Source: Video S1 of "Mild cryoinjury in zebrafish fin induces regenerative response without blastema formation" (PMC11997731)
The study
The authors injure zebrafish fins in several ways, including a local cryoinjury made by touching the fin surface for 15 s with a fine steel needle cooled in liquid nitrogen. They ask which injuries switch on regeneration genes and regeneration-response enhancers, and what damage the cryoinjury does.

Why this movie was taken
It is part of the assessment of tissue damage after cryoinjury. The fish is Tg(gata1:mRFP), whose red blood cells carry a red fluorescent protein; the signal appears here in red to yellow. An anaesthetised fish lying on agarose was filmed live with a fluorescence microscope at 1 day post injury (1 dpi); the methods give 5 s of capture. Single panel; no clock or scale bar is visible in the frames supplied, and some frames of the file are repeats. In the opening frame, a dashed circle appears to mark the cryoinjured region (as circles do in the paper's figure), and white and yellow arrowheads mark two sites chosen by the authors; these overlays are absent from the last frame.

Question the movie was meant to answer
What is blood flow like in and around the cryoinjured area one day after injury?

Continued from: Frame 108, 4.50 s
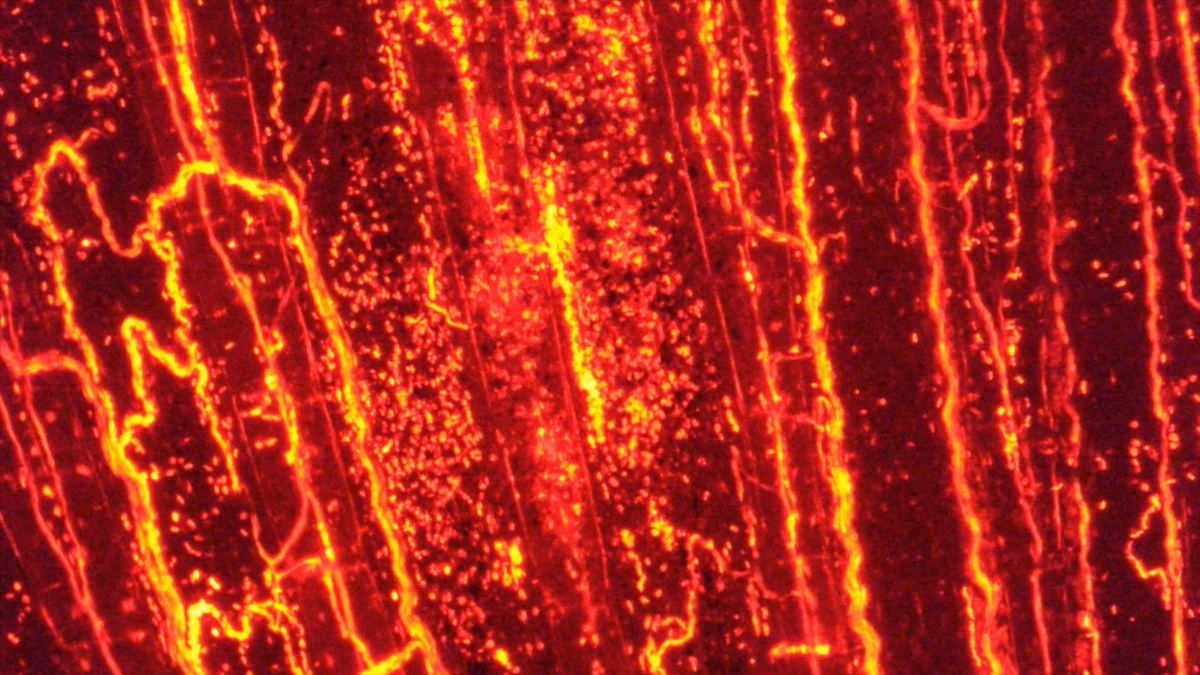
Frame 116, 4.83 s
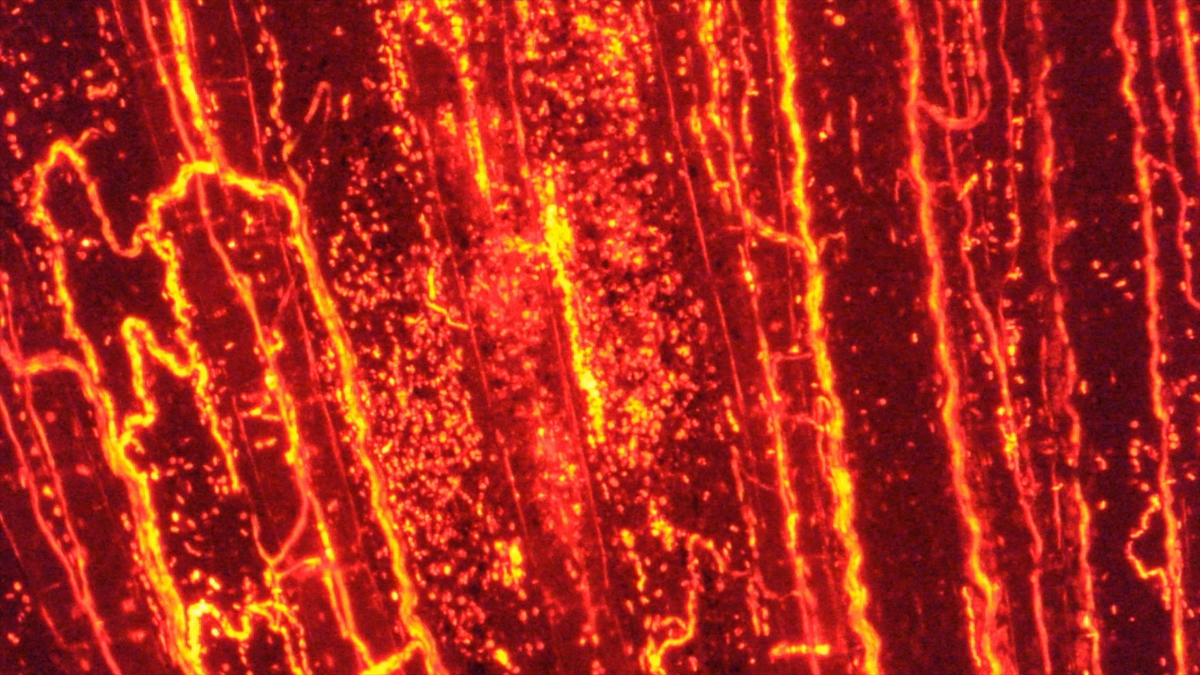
The red cells show no resolvable redistribution in this interval: the hooked thread beside the nearest uninjured ray and the streaks on the tortuous flank stay as they were, as do the central scatter and packed column. This is probably one more run of repeated images, so it is not fresh evidence of stagnation.

Across the capture so far, blood has moved outward in narrow vessels and returned in the large vessels on both flanks, and trains of cells have passed through fine branches between rays and just inside the injury's margin. Over most of the core, by contrast, the scattered cells, the segment at the yellow arrowhead and the packed column at the white one have kept their places. The exception is a thin vessel along the central ray, whose few cells have advanced outward at every step. The movie therefore supports perfusion around the injury, stagnant blood in the central vein-like column, and one slow, sparsely filled route through the core one day after freezing, with many red cells probably outside vessels. Clotting, collapse or rupture could each block the column, and a red-cell marker cannot tell them apart. Plasma flow without red cells remains possible.

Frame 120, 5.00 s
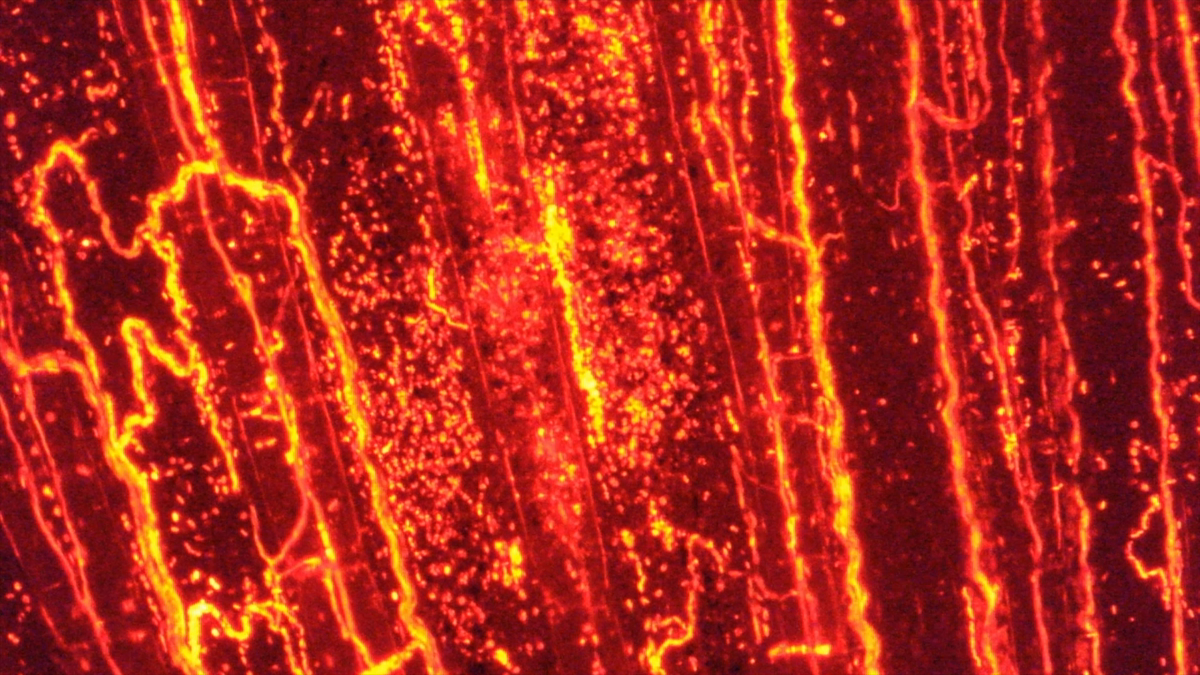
Red cells advance along a capillary in the inter-ray tissue beside the wound, and their direction is clear. The hooked thread on the nearest uninjured ray, short since the last step, now lengthens away from the large vessel and curls at its far end, just as the earlier train did before it moved on along the same course. The source is less certain: the large vessel itself carries blood toward the fin base, as a vein would, so the branch may cross it from a deeper supply.

On the tortuous flank, the slanting streak beyond the arch spreads into separate cells farther down its limb, as when a dense train loosens. Just inside the circle, the link to the less tortuous flank vessel looks less even near its inner end as cells pass. These changes come together at the start and then hold.

The central scatter and both blind-ending columns stay in place across this step too, while the columns on the flanks shift by about half a cell length. The thin vessel along the central ray again moves its few cells outward. At one day the core is thus mostly stagnant, with one slow route still open.

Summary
Each fin ray carries an artery flanked by veins (PMC12924073), and fine branches link the rays. Because gata1:mRFP labels red cells rather than vessel walls, a branch shows only while red cells fill it. Red cells advanced in 13 abrupt steps, about 0.4 s apart, separated by repeated images. The large vessels on both flanks moved blood toward the end where the rays converge, probably the fin base, by about half a cell length per step. Narrow vessels just inside the margin and in the farthest ray carried it outward. An arched vessel on the tortuous flank received blood from a ray and divided it between the trunk at the injury's edge and slower winding vessels. Trains of cells left the nearest uninjured ray through an inter-ray capillary (2.90–5.00 s), and others passed round a hairpin loop on the tortuous flank. Throughout, nearly all scattered red cells in the core, the segment at the yellow arrowhead and the packed column at the white one stayed fixed. One thin vessel along the central ray, between the yellow arrowhead and the column, moved its few cells slowly outward at every step.

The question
One day after freezing, blood flows around the injury and inside its margin, and most of the core is stagnant but not all of it. The movie answers this well. The packed column at the white arrowhead showed no movement, while flank columns filled almost as brightly shifted at each step, so it is congested, stagnant blood. Near the yellow arrowhead, flow is reduced rather than absent: cells in the thin central vessel advanced by about a quarter to a half of a cell length per step in its inner part and about one nearer the outer margin. Toward the tortuous side, two files of cells inside the circle crept by about a cell length in all. Speeds assume that the file plays in real time. In Video S2, at 3 dpi, red cells move through the vessels at both sites, so the central vein is not permanently lost. In a harsher model that froze across the whole fin, the injured tissue had no circulation and part was shed (PMC4920184); this local injury is milder. The cause of the blockage and any plasma flow remain unresolved.

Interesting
1. In the central ray, the wide, vein-like column is stagnant while a thin vessel with outward flow, probably the artery, still carries cells. Slow, low-pressure veins may clot or congest more readily after freezing. Confidence is high in the difference, low in the cause. A line with labelled endothelium and labelled thrombocytes, imaged from minutes to three days after freezing, would test it.

2. Many red cells in the wound remain distinct and sharply bounded, so they have probably kept their membranes a day after injury, suggesting slow clearance. Confidence is moderate that they are intact, but low that none have been swallowed by phagocytes. Imaging with a macrophage reporter over several days, with and without macrophage depletion, would show how they are cleared.

3. Some single red cells stay fixed in uninjured inter-ray tissue, even beside changing vessels. One had sat still for well over a second and was gone once a train reached it (3.32 s), so at least some are paused in capillaries; others could be stuck to vessel walls or leaked. Confidence is high that they are static, but low on the cause. Endothelial labelling with an injected plasma tracer would locate them, and uninjured fish would show whether freezing matters.

